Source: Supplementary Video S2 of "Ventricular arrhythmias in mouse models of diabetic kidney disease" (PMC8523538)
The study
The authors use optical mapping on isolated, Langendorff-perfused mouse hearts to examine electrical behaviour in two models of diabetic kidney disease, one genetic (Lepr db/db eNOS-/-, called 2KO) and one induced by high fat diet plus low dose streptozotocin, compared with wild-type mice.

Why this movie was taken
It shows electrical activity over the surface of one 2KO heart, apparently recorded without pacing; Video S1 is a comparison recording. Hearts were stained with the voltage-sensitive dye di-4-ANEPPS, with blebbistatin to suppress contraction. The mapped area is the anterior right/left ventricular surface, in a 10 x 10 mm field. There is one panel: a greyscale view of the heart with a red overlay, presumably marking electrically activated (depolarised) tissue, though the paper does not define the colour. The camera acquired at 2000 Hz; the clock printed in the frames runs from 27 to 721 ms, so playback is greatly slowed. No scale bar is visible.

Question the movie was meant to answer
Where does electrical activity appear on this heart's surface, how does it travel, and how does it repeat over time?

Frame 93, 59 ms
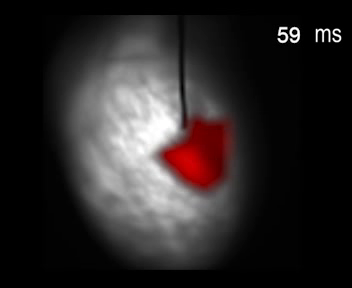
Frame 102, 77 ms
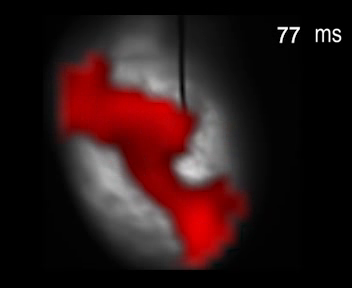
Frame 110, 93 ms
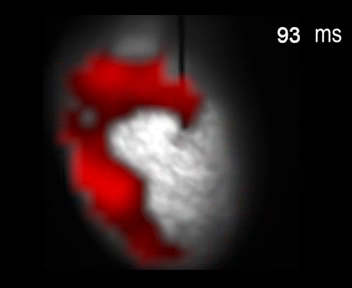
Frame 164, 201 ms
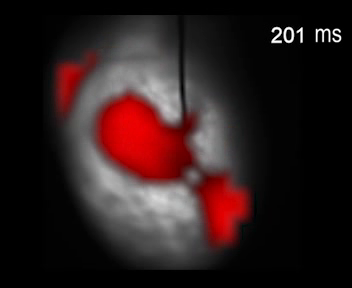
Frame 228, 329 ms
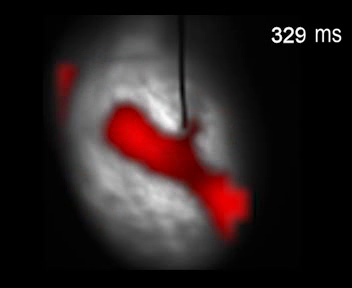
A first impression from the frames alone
The separate right basal patch makes a simple posterior return path harder to accept. Seen in frames: a patch appears at the right basal margin while unmarked muscle separates it from the central wave (65, 201, 329 and 721 ms), about 23 to 29 ms after the left flank fires. The visible arms merge on the right flank only by about 91 ms, and the left flank fires again near 107 ms. Inference: if the patch is the far end of a wave that left the left margin across the hidden posterior wall, that wall has already been activated left to right. A return from right flank to left margin through the same layer would then have to re-excite it about 40 ms later, in the opposite direction. That is possible with short mouse action potentials but restrictive. A focus or small circuit near the left lateral wall, or a return through septum, deeper layers or Purkinje fibres, becomes more attractive.

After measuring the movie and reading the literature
A second wave enters at the right base
In one diabetic mouse heart with a fast abnormal rhythm, all ten complete beats start at one edge and are followed about 28 ms later by a separate wave entering at the opposite upper edge, which makes a simple loop around the back of the heart less attractive but does not rule it out.

What would settle the mechanism, recordings from the back wall, septum or endocardium, or a pacing response, does not exist for this heart. What follows rests on one heart, one view and ten complete beats.

Each beat starts at the left basal edge of the view, every 65.3 ms. The first reader saw a second patch light up at the opposite, right basal edge while unmarked muscle still separates it from the main wave. This is confirmed in 10 of 10 beats. It comes 28.0 ms after the left base (25.8-29.9) and stays separate for 4-8 ms. The delay barely depends on display threshold. The patch lights along the margin almost at once and moves inward, so it is a wave arriving from hidden muscle. Wild-type sinus rhythm fills almost at once and shows nothing like it, a weak control.

The inference is partly supported. If the patch came over the back, its speed would be about 0.36 m/s, ordinary for this strain. A return from the last right-flank muscle has 13.8 ms and needs roughly 0.5-0.75 m/s, estimated from heart width. Right-flank timing also does not carry over to the next beat: slopes of 0.05 and 0.09, with intervals that exclude the value of 1 expected from a fixed delay. The patch and central wave alternate between early and late beats, the right flank the opposite way, and the left base by under 1 ms.

Several measurements go against this reading. At the lower right flank the wave moves outward to the margin in 10 of 10 beats. So only a basal band of the back wall need have been excited already, and a return lower down stays possible. The left base alternates by -0.2 to +0.9 ms depending on how onset is defined, and an alternating delay inside a circuit could hide the link.

The reader also omitted a visible candidate: a late arm along the anterior base that ends about 1.5 mm from the origin, 14.8 ms before the next beat. No red bridges the gap, and its timing is not reliably tighter than the right flank's. It may be a return path or may die out.

I favour a driver near the left base (about 60%), a focus or small hidden circuit more than a basal loop. Septal and Purkinje routes (about 20%) and a posterior return (about 20%) remain.

Red marks only the top of the action potential, so refractoriness cannot be read. Clock and legend disagree twofold. The paper cites the movie once and, in passages and figures viewed, analyses none of this. Two-site breakthrough is known in sinus rhythm, and discordant alternans elsewhere, so this is a new case of a known kind.

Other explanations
1. Anterior basal loop (about 20%). FOR: a visible arm moves toward the origin and ends 14.8 ms before the next beat; activation in view spans about 51 of 65 ms on this route; a line of about 10 ms delay separates the first domain from the central wave. AGAINST: no red crosses the last 1 mm or more (about 0.1 m/s would be needed); its slope on the next beat is -0.23 (CI -0.91 to 0.36), though its own spread of 0.26 ms is too small to test; its tight lag is not robust, since alternation of the lag is 0.1-1.3 ms depending on onset definition and at half-peak exceeds the right flank's 0.7-0.9 ms. Early-meets-late is not proof.
2. Posterior right-to-left return through the same basal muscle, the model the finding doubts (about 8%). AGAINST: its right end fired about 24 ms before; speed; slopes near 0. Cannot be seen.
3. Posterior return through lower back wall not yet excited (about 12%). FOR: outward motion at the lower right margin, 10 of 10 beats. AGAINST: needs 0.5-0.75 m/s; slopes near 0.
4. Septal, deep or Purkinje return (about 20%). FOR: fast, hidden; patch and central wave alternate in phase. AGAINST: no direct evidence. Within-parity correlation of the patch with the central wave is only 0.21, and highest (0.81) with the left apical margin, which may be shared error in the left-base reference.
5. Patch a display artefact (under 5%). FOR: straight mask edges, coarse blocks, thresholding. AGAINST: 10 of 10 beats, inward motion, threshold-independent lag.

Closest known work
Nearest opened: PMC8523538, the source. Same movie, labelled spontaneous VT; left as new is only the description of this one rhythm: the late right-basal entry, opposite alternation and basal arm.
PMC4157545 (opened, passages): review of mouse voltage mapping; wild-type sinus rhythm typically shows two anterior breakthroughs, for LV and RV, and whole-surface imaging is advocated. Differs: not this VT.
PMC7957598 (opened, passages): sinus breakthrough in adult mouse LV, mostly apical, in 30% away from the apex along the left margin, explained by Purkinje delivery. Differs: sinus, LV only.
PMC12221671 (opened, passages): CPVT mouse; notes that retrograde conduction-system activation can give distal breakthroughs. Differs: paced.
PMC13327769 (opened, passages): optical plus electrical mapping of VT, rabbit; a method match.
PMC8490461 (opened, keyword hits only in references): panoramic mouse system that could test this.
PMC5655020 (not opened, abstract only): spatially discordant alternans, rabbit.
PMC2515360 (mouse CPVT arrhythmia mechanisms) and PMC2650268 (panoramic rabbit VT): possibly closest, not in the open collection, so untested.

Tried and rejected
Patch as threshold noise: rejected. Patch as extension of the central wave: rejected, muscle between fires later than both. 'Unmarked' as resting muscle: unsafe; red lasts about 9 frames per beat here and under 3 in S1, much shorter than the paper's APD, so refractoriness cannot be read. 'The left-base clock has no alternation': weakened, -0.2 to +0.9 ms by definition. 'The basal arm locks to the next beat better than the right flank': withdrawn, reverses at half-peak. Alternation as disproof of every circuit: rejected, nodes and alternating delays remain. Visible bridge from basal arm to origin: not found. Repeated frames: only in the title section, frames 18-63.

